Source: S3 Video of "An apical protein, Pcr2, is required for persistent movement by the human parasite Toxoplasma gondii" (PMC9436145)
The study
The authors study Pcr2, a protein of the preconoidal region at the apical end of the parasite. They compare parental parasites, a knock-in line in which the gene is replaced by an mEmerald-tagged Pcr2, and a knockout line made from the knock-in, and test steps of the parasite's cycle in cultured host cells.

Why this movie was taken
It is an induced-egress assay. Parasites growing inside host cells (human fibroblasts or monkey BS-C-1 cells; the caption does not say which) are treated with 5 µM A23187, a calcium ionophore. DAPI, here a DNA dye that cannot cross intact cell membranes and is only dim until bound to DNA, is in the medium. Columns: WT (RHΔhxΔku80), mE-Pcr2 KI, pcr2 KO. Top row: transmitted light (DIC) with DAPI overlaid in cyan; bottom row: DAPI alone. One frame every 5 s; printed clock (min:s) from 00:10 to 06:30. Scale bar 5 µm.

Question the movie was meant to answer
After ionophore, does DAPI enter the host cells, when and where does it appear, and what do the parasites and host cells do in each line?

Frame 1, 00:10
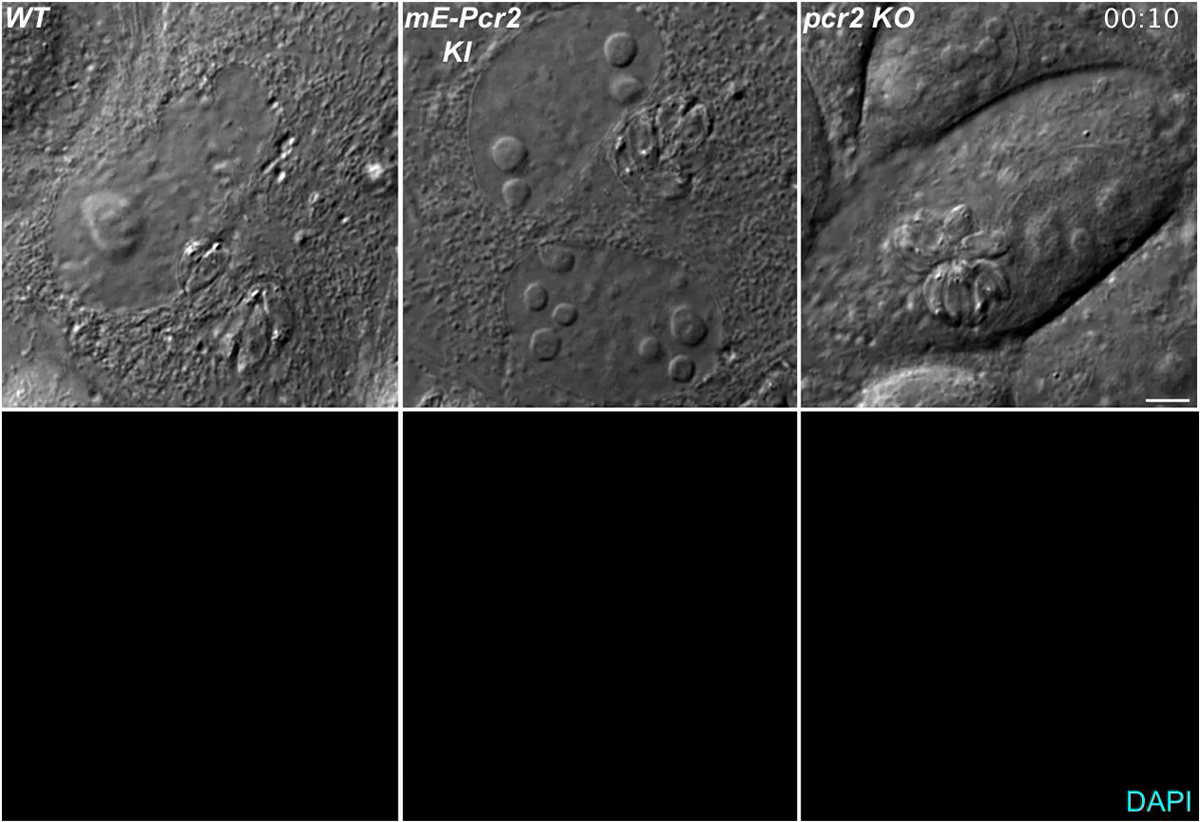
Toxoplasma parasites sit here in their intracellular, replicating state: crescent-shaped daughters packed side by side in parasitophorous vacuoles, inside host cells whose membranes still keep DAPI out. The WT field has two small groups beside a host nucleus, the KI a compact group pressed against a nucleus with several prominent nucleoli, and the KO two adjoining clusters, which could be one vacuole or two.

To leave, a parasite has to open both the vacuole and the host plasma membrane, then drive itself out. In other work, a calcium rise triggers micronemes to secrete at the apical end, releasing adhesins and the pore-forming protein PLP1, while actomyosin gliding supplies the force. A23187 imposes that calcium signal. Because Pcr2 sits in the preconoidal region, at the apical tip where secretion and motility machinery converge, its loss could impair either step. DAPI separates them: a breached host cell should admit the dye and its nuclear DNA should light up, whether or not the parasites move away.

At 00:10 none of this has visibly begun. All three DAPI panels are dark even though large host nuclei lie in view, so the host membranes are intact to the dye, and the parasites remain grouped. A single still cannot show whether they are already moving.

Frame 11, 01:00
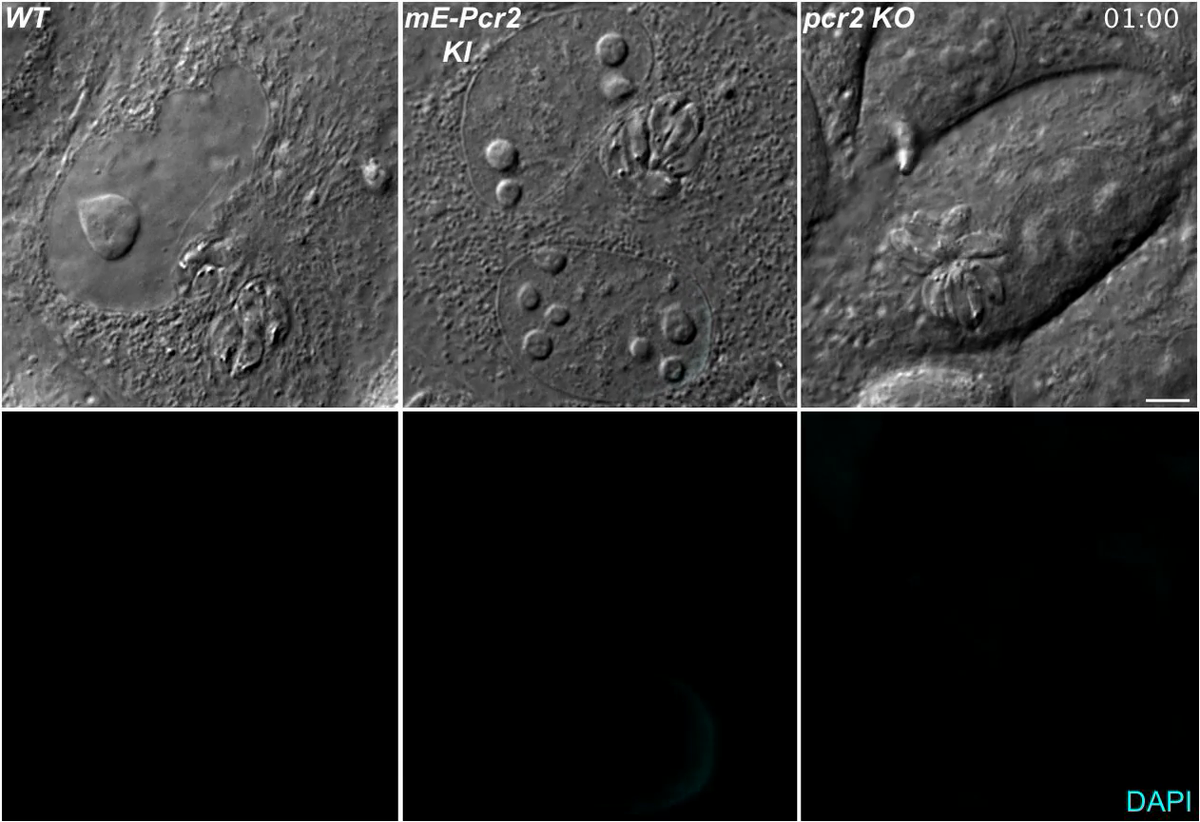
The parasites are beginning to respond, at different points in each field. In WT, the small group beside the nucleus kept its compact, rounded arrangement until 00:50, but by 01:00 its parasites have shifted and one lies stretched along the nuclear edge. This is probably the onset of motility, and with DAPI still dark it precedes any detectable breach of this host cell.

In the KI, DAPI has just begun to bind host DNA, as a thin crescent along one edge of the lower nucleus. One-sided staining suggests that dye is arriving from that side and being captured by the first chromatin it meets. That edge faces away from the visible vacuole, whose parasites are still bunched, so the breach could come from parasites out of view.

In the KO, both clusters stay put. A separate crescent-shaped cell, probably a parasite from outside the field, appears by 00:20 and bends and reorients; gliding and drifting are not distinguishable here. The very faint DAPI haze near neighbouring cells is only suggestive of entry.

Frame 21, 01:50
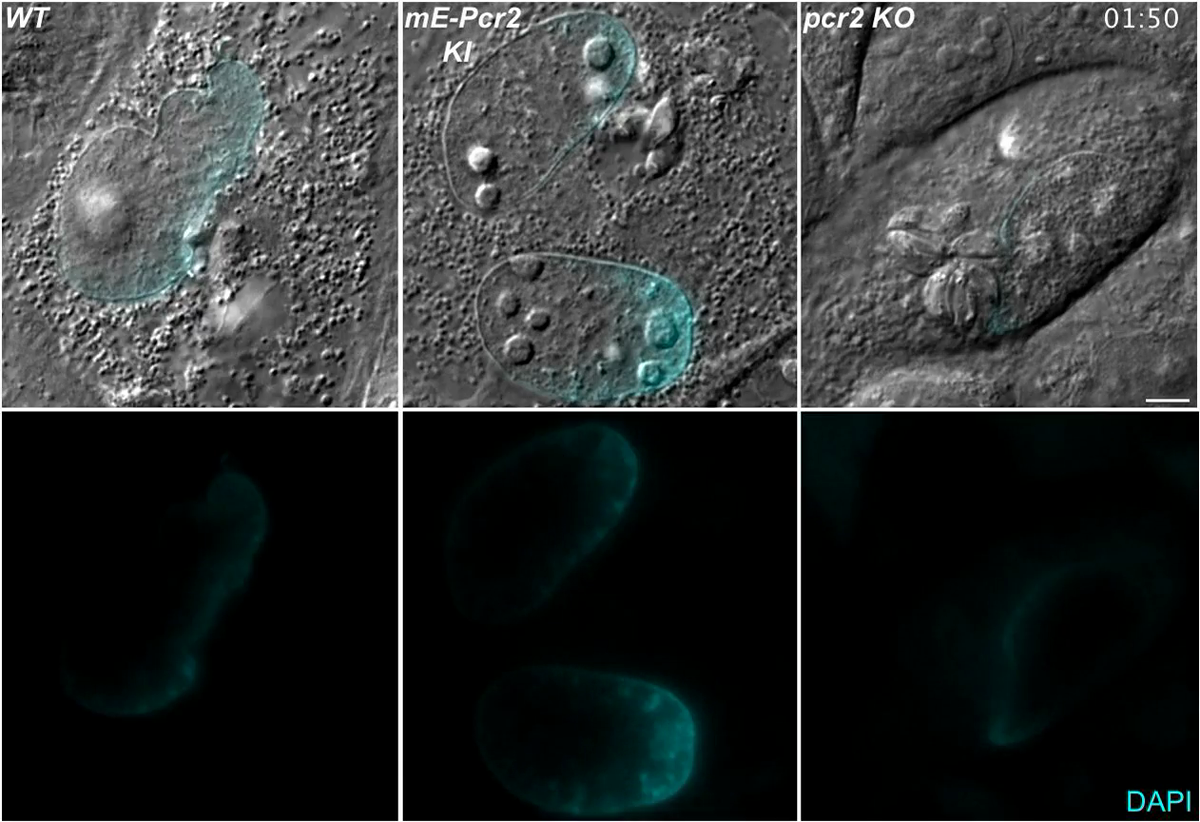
The host membranes are now open in all three fields, but the grouped parasites leave in only two. In WT, the larger group is still in place at 01:15. By 01:20–01:25 it has broken out of its position, leaving a smooth space that is probably the emptied vacuole, just as DAPI starts binding DNA along the nuclear edge facing it. The host cytoplasm turns coarsely granular at the same time, probably organelles swelling and rounding as the ruptured cell loses ionic control.

In the KI, dye reaches the upper nucleus by about 01:15, while its neighbouring parasites are still bunched; they loosen from 01:25 and only a few remain by 01:50. Both nuclei stain from the same side, which fits one entry route, perhaps into a shared cytoplasm.

In the KO, a faint DAPI haze gathers in the host cytoplasm around the clusters from about 01:10, and an arc appears from 01:30–01:35 on the nuclear edge facing them, yet these parasites shift only slightly. This suggests that membrane lysis, and probably the secretion behind it, works without Pcr2 while effective movement lags. In other work, ionophore permeabilised hosts even when parasites were immobilised, provided they had PLP1 [PMC4223073]. The separate parasite travels about 11 µm over the host between 01:40 and 01:50, roughly 1 µm/s; that would suit gliding, but drift remains possible.

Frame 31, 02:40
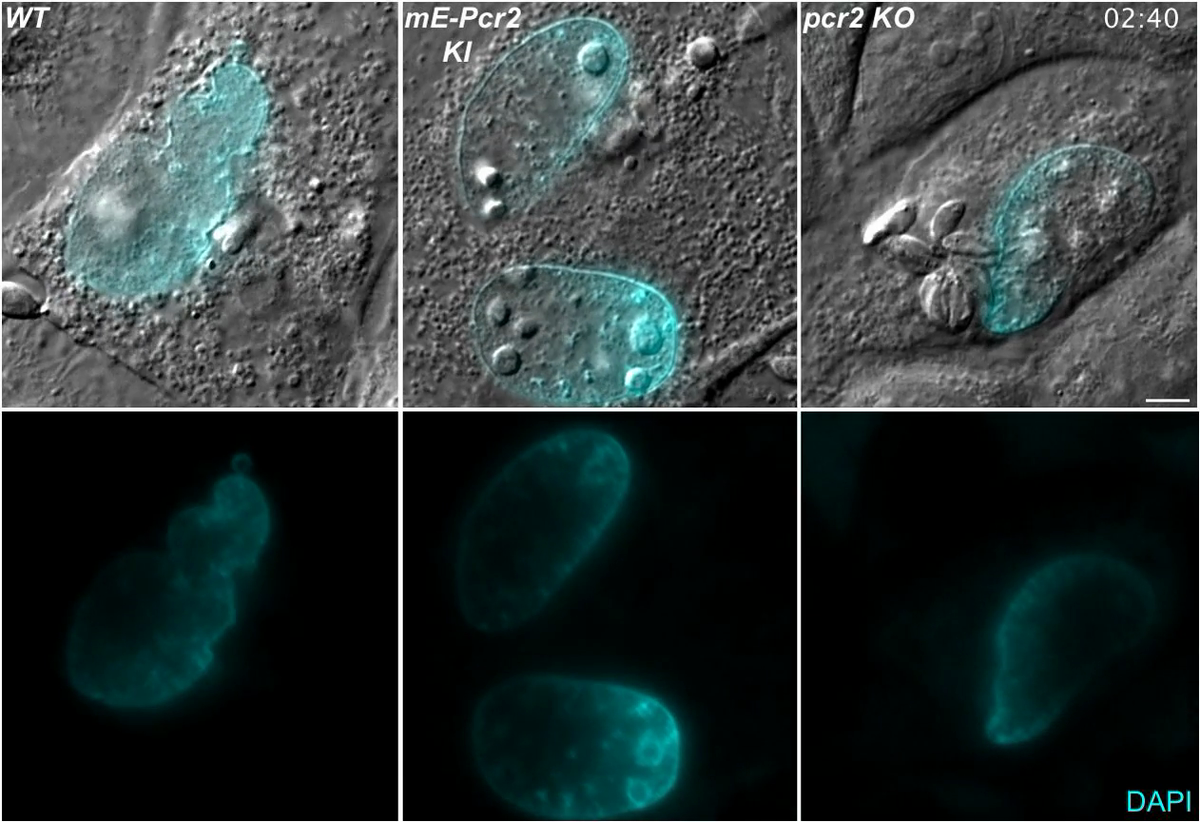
Egress is finishing in WT and the KI, while the knockout clusters loosen without leaving. In WT, a parasite surfaces near the host margin from about 01:55 and pushes across it by 02:15, a fast, directed exit that looks like gliding. It then stalls, and through 02:40 its rear end stays against the margin. A second, out-of-focus body crosses the host toward the opposite side between 02:00 and 02:30, so exits are not confined to one route. One parasite stays behind, against the nucleus. In the KI, the last sharply visible parasite beside the upper nucleus goes between 02:30 and 02:40; farther off, an elongated parasite at 02:00 becomes a round body at 02:05, probably by turning end-on.

The breached hosts keep filling with dye. DAPI spreads across each nucleus and outlines KI nucleoli, where chromatin probably gathers. The WT nucleus wrinkles and carries a small bleb as its cell edge draws in, consistent with collapse after lysis.

In the KO, DAPI brightens along the nuclear edge facing the clusters and spreads around the rim. One cluster fans into separate parasites while the other stays compact. The separate parasite reverses, comes back over the host and by 02:40 probably lies against the outermost fanned parasite; steady drift would not explain that turn. With the host open for about a minute, lysis alone is not dispersing the clusters, which strengthens the case for a motility defect.

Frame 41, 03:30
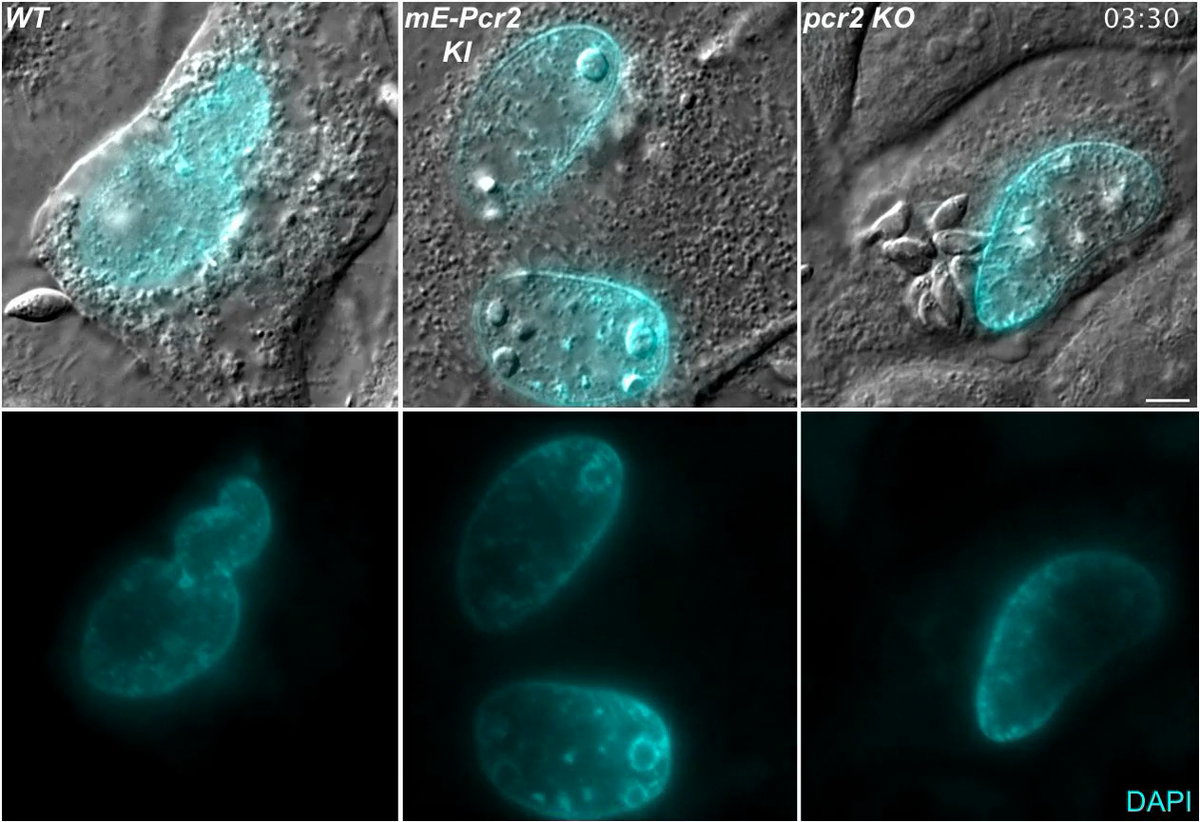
The knockout clusters keep loosening but still do not leave, although their host has now been open for about two minutes. The cluster that was compact at 02:40 splays from about 03:00 into separate parasites, yet all stay beside the nucleus. One parasite does move off: lying against the outer edge of the fanned cluster at 02:50, it slides outward past it and reaches the edge of view by 03:05, about 8 µm in 15 s. It is probably the parasite that had been roaming over the host, though a hidden cluster member is possible; either way, a parasite in the knockout culture can make a longer displacement. No DAPI spots appear inside the cluster parasites, which argues against their own membranes having ruptured. DAPI now rims the whole host nucleus, and the edge facing the parasites changes from indented to bulging, probably through nuclear swelling or relief of their pressure.

In WT, the lysed host draws in sharply from about 03:05, its nucleus becoming smaller and rounder. The parasite at its margin still has one end at the receding edge and may be pulled along. Bright bodies, probably escaped parasites, lie against the opposite margin from 02:50. The parasite beside the nucleus becomes hard to see.

In the KI, the round body shrinks to a small bright spot at 03:00 and stays there, probably tilted or out of focus, while DAPI sharpens around nucleoli and in chromatin foci.

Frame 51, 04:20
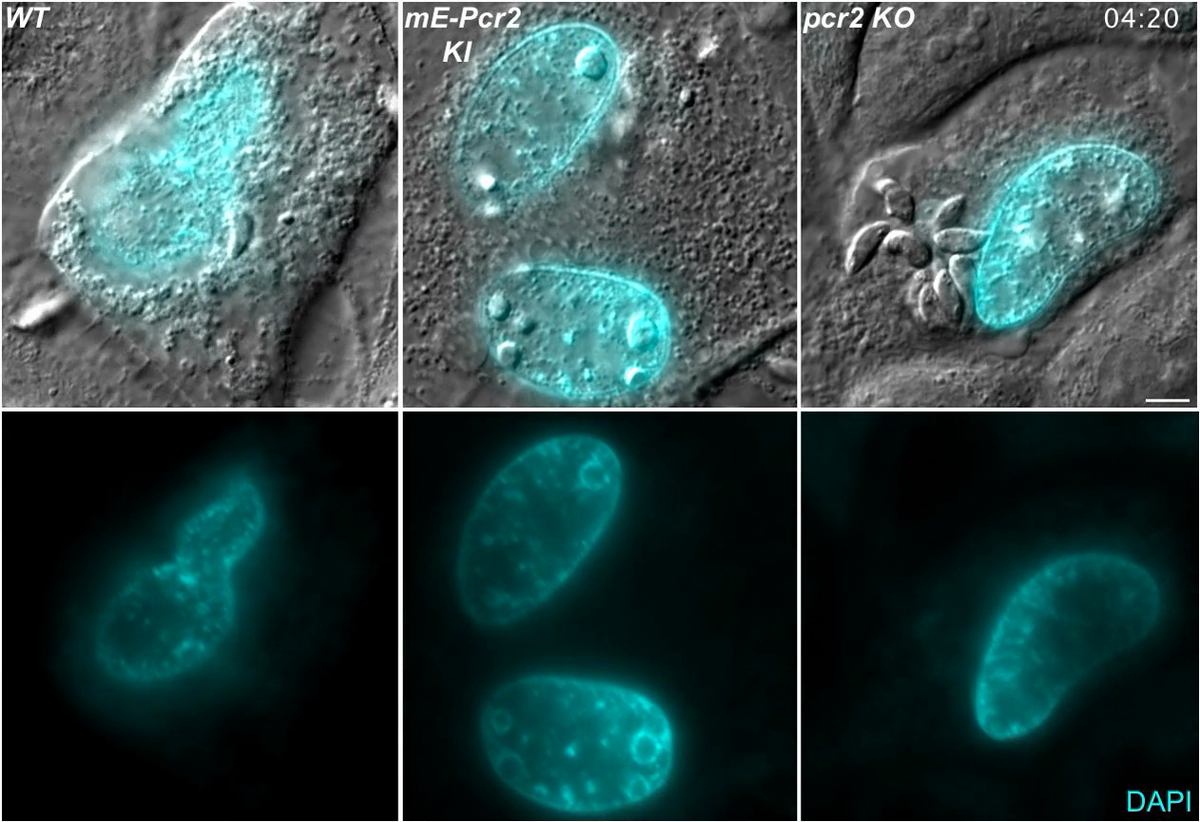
The knockout parasites become more active but still stay put, nearly three minutes after their host opened. Between 04:00 and 04:15 one member of the fanned cluster works its way outward, first as a small knob and then as a kinked, constricted body, as if squeezing through a narrow opening or bending sharply; it then stops. By 04:20 the cluster forms a rosette, its members bent and radiating from a common centre. They may still be tethered at their basal ends by the residual body left from division, so they can flex and reorient without a sustained run outward. In other work, wild-type parasites leave that body behind at egress [PMC5375643]. A smooth, rounded border, faint at first, is clear around them by 03:55, probably host membrane blistering or retracting as the lysed cell fails.

In WT, the parasite at the host margin swings back and forth rather than leaving, which fits pivoting on an attached end, though the shrinking host may also move it. The parasite beside the nucleus is visible again by 04:05, so it had only been obscured; not every wild-type parasite escapes promptly. The host nucleus keeps shrinking, and DAPI gathers into bright chromatin clumps.

In the KI, DAPI now outlines further nucleoli, consistent with deeper dye penetration. A crescent-shaped body, probably an escaped parasite, comes into view beyond the upper nucleus from about 03:40 and is gone by 04:05.

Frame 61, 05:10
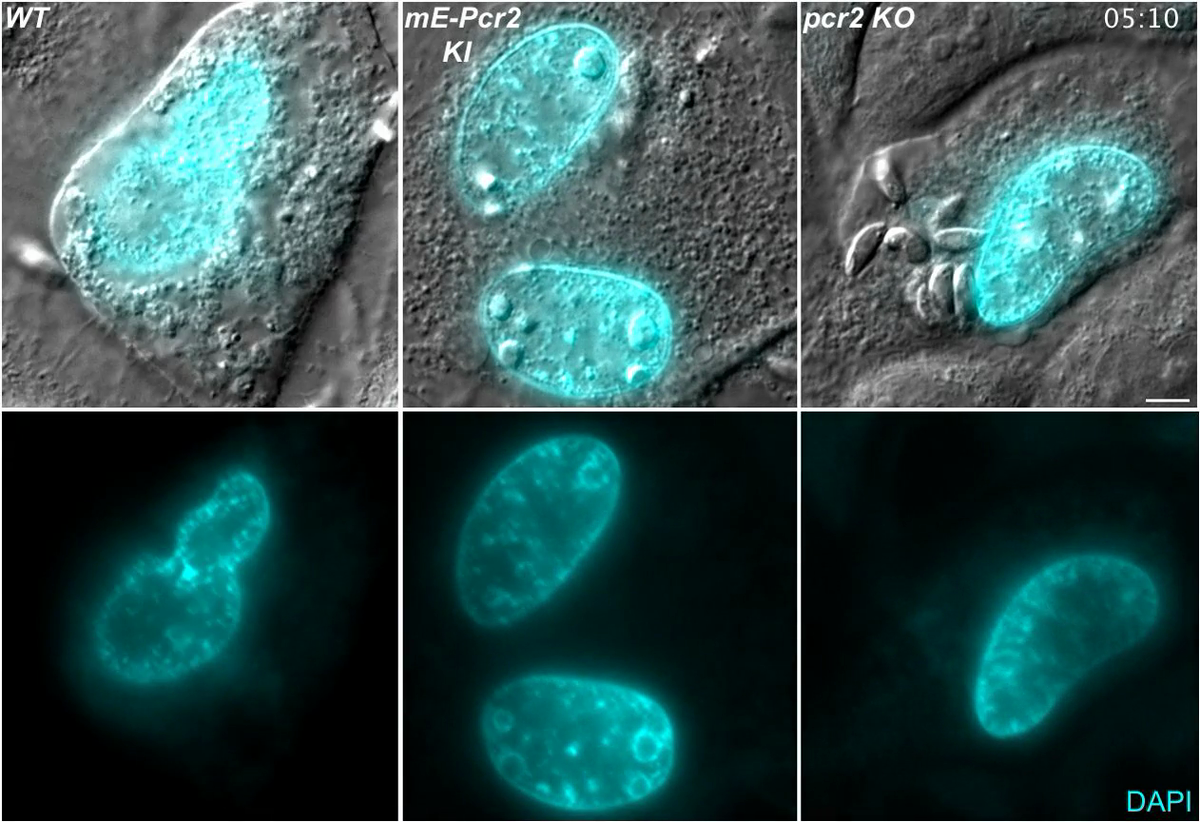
The knockout parasites are still moving without going anywhere, more than three and a half minutes after their host opened. The member that had worked outward from the rosette jumps to the surrounding rounded border between 04:40 and 04:45, then stops there. Its neighbours barely move, and the lower group stays beside the nucleus, shuffling into a new parallel arrangement by 05:00. Brief, short displacements like this suggest that the motor can act but cannot sustain a run, although a basal tether or the border itself could also hold them back.

In WT, the parasite at the host margin keeps swinging and bending about its contact with the cell edge, reversing direction, which favours active pivoting over simple dragging by the shrinking host. The one beside the nucleus is visible until 05:00 but not at 05:10, probably because the focal plane changed. A bright body then sits right on the opposite margin; since bright bodies have lain along that side since 02:50, it is more likely one of those shifting than the parasite from the nucleus. The host nucleus has shortened, and the notch it had from the start is now a waist between two lobes, with DAPI-dense chromatin there.

In the KI, the hosts only accumulate more DAPI in chromatin foci.

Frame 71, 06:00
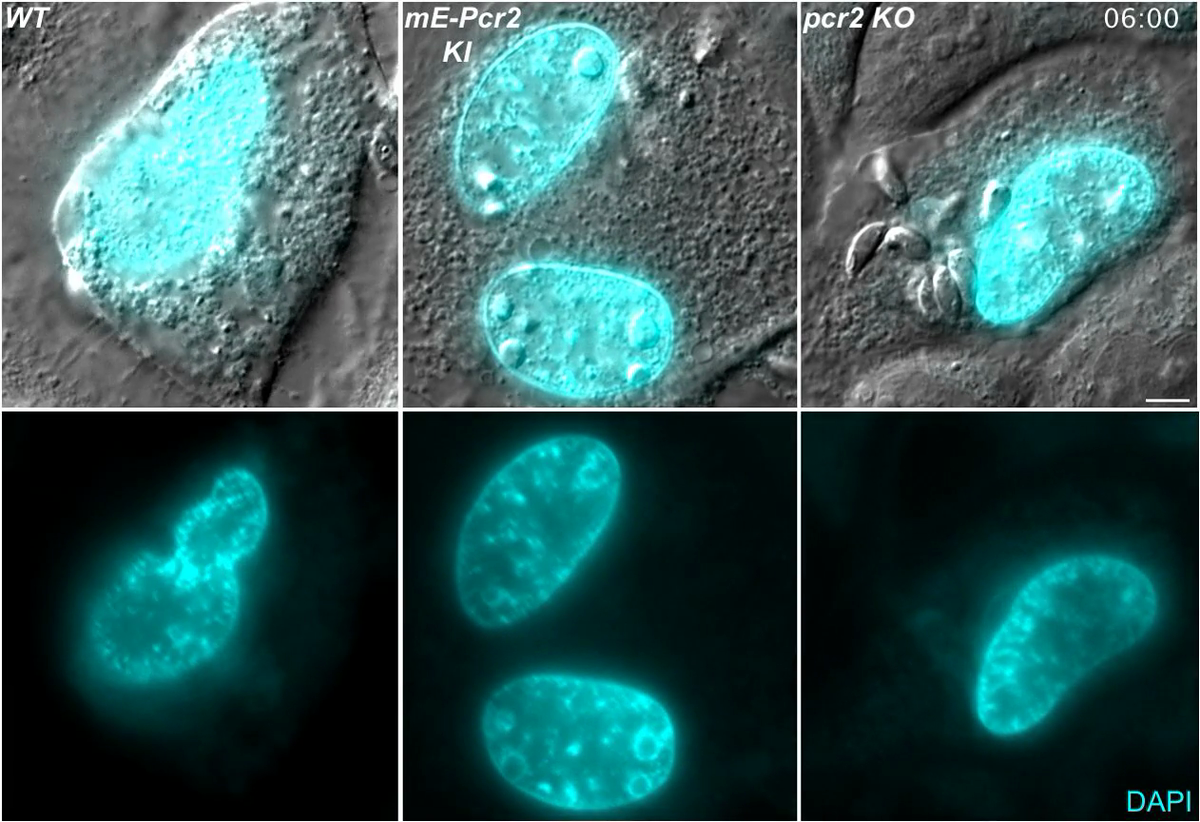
A knockout parasite now makes clear displacements, but they are short, they reverse, and they keep it beside the nucleus. The parasite that lay between the rosette and the host nucleus tilts at 05:25 and by 05:30 has slid along the nuclear edge. It swings back toward the rosette between 05:40 and 05:50, then moves out again by 05:55, ending about 5 µm, most of a body length, from its start. The member of the lower group nearest the nucleus stretches up toward the vacated spot with a narrowed tip, while the others barely move, including the one stopped at the rounded border. So losing Pcr2 does not abolish movement. The back-and-forth probably reflects motility that starts but is poorly sustained; a flexible basal tether pulling the parasite back is also possible.

In WT, the parasite on the margin nearest the nucleus extends outward as a crescent at 05:20, then appears as a compact bright body at the cell edge by 05:45. It probably pivoted upright on an attached end, although partial withdrawal beneath the edge is possible. A parasite against the opposite margin comes into focus as a rounded cell and stays there.

In the lysed WT host, DAPI-dense chromatin broadens across the nuclear waist. The KI hosts simply gain brighter chromatin foci.

